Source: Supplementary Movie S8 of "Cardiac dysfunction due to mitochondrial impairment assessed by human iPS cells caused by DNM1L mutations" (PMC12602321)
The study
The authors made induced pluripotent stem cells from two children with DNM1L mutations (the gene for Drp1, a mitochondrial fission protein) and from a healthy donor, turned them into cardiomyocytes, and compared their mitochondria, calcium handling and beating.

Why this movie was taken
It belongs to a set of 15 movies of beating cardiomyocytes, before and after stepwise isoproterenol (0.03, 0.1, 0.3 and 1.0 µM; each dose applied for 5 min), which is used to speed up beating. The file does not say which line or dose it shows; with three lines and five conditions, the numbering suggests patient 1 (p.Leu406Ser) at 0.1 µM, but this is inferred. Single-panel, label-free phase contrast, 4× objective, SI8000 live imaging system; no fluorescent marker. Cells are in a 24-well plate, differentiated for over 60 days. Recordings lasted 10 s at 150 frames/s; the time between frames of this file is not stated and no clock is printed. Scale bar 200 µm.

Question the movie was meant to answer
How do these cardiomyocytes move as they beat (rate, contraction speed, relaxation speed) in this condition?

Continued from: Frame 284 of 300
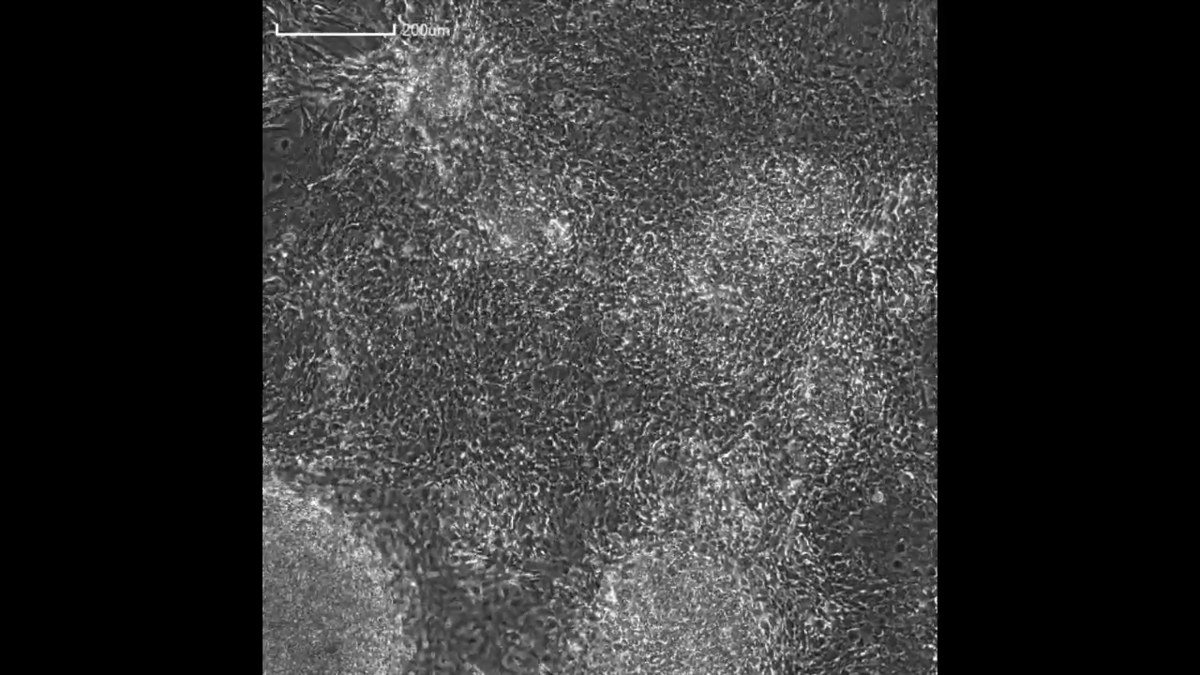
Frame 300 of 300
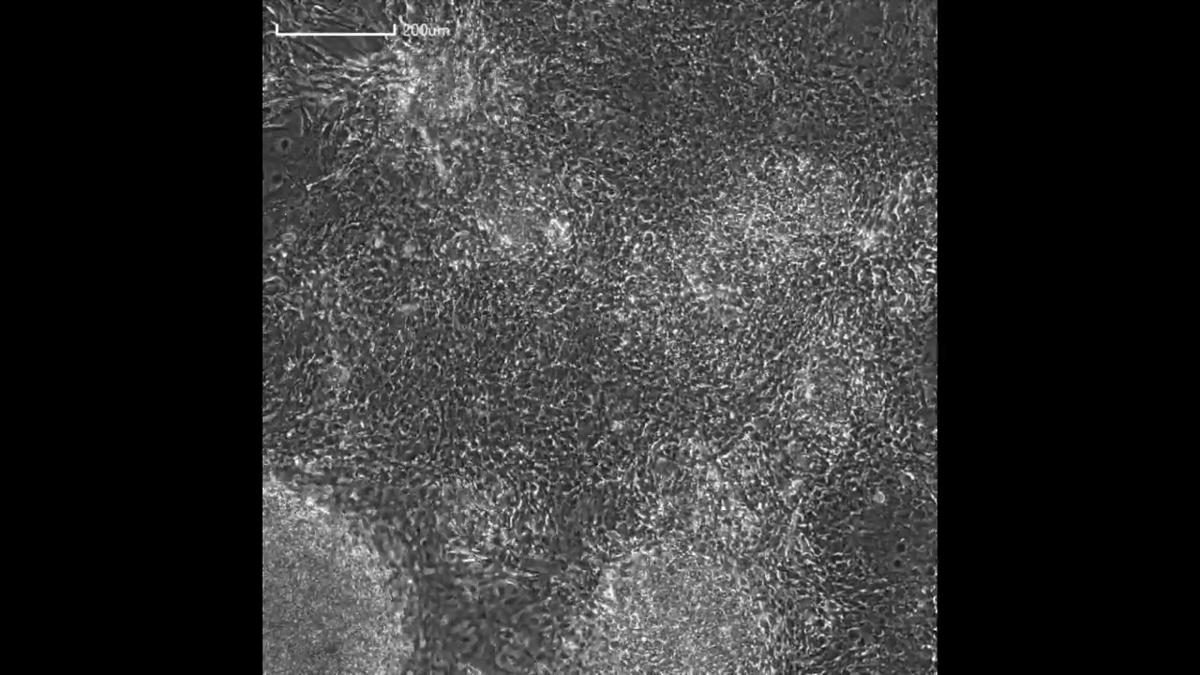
The cardiomyocytes finish relaxing, rest until frame 294 and then contract again, so the movie ends with most of the sheet held near peak shortening. In frame 295 the far-side cells have already moved close to 4 µm while cells in the gap between the mounds have barely begun; by frame 297 the gap cells are about 11 µm from rest, toward the rounded mound, and by frame 300 about 12 µm. The bright cluster above the mound is drawn about 6 µm toward the middle of the sheet. The far-side cells are already recoiling at frame 300, repeating the order of the first beat: first to shorten, first to relax.

This is the fourteenth contraction. Thirteen cycles separate it from the first onset near frame 11, an average of 21.8 frames, so the sheet keeps a regular pacemaker rhythm of about 82 beats per minute if frames are 33 ms apart, with no visible contracture. Rate, shortening time and relaxation time can be followed from beat to beat, but judging isoproterenol or Drp1 effects needs the baseline and control movies.

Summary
These iPSC-derived cardiomyocytes behave as one coupled sheet that paces itself. Known physiology supplies the unseen steps: pacemaker-like cells fire, gap junctions spread the action potential, calcium drives myosin, and SERCA and sodium-calcium exchange clear the calcium. Fourteen contractions start near frames 11, 33, 55, 77, 98, 120, 142, 163, 185, 207, 229, 251, 273 and 295. Each begins on the side away from the rounded mound and reaches the opposite side about one frame later. Most regions move 4–6 µm, cells in the gap between the mounds about 12 µm, and the rounded mound less than about 0.5 µm. The sheet returns to the same layout after every beat, with no contracture or detachment; the last frame catches it contracted. Calcium, ATP and Drp1 activity were never visible.

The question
The movie answers it well for rate and timing. Thirteen intervals average 21.8 frames, about 82 beats per minute if 300 frames span 10 s. On that timing, shortening (10–90%) takes about 0.04–0.09 s, regions stay beyond half their displacement for 0.18–0.27 s, and relaxation (90–10%) takes 0.08–0.18 s. Peak speeds are about 70–200 µm/s in contraction and 40–120 µm/s in relaxation, probably underestimates at this frame spacing; the first beat's relaxation is distorted by repeated images.

Movies S6, S7, S9 and S10 show this same field, which supports S8 as the third step of one dose series, although line and dose remain inferred. The rate is about 29 beats per minute in S6, 35 in S7, 82 here and 86 in S9. Against S6, the central tissue shortens faster (about 45 to 70 µm/s) and stays contracted for less time (0.30 to 0.24 s), while its relaxation speed changes little (33 to 38 µm/s); other regions differ. Faster beating and shortening are what isoproterenol does in other iPSC-cardiomyocyte sheets (PMC7511828), but there is no untreated time control, and a Drp1 effect needs the healthy line compared at matched dose and rate.

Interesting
First, cells in the gap and beside the rounded mound move toward it, while the cluster farther above moves toward the middle of the sheet, and the mound stays almost still. Several contractile centres may pull against a stiff or weakly contracting mass. Confidence is high for the motion, moderate for the cause; calcium imaging with troponin T staining would separate active from passive tissue.

Second, in the clearly recorded beats the far-side cells, the tissue above the mound and part of the thick upper cluster swing 1–2 µm past rest, 8–9 frames after onset. They relax early, while neighbours are still shortened, so they are probably pulled by that uneven relaxation; a late local contraction is less likely. Confidence is moderate; voltage or calcium dye would distinguish these.

Third, the rhythm is very even, with no dropped or early beat in 14, whereas S10 varies from 21 to 25 frames and has one pause of about 41. One dominant pacemaker probably captures the sheet here. Confidence is high for regularity, low for the cause; optical mapping could locate the pacemaker, and an If blocker such as ivabradine could test its mechanism.

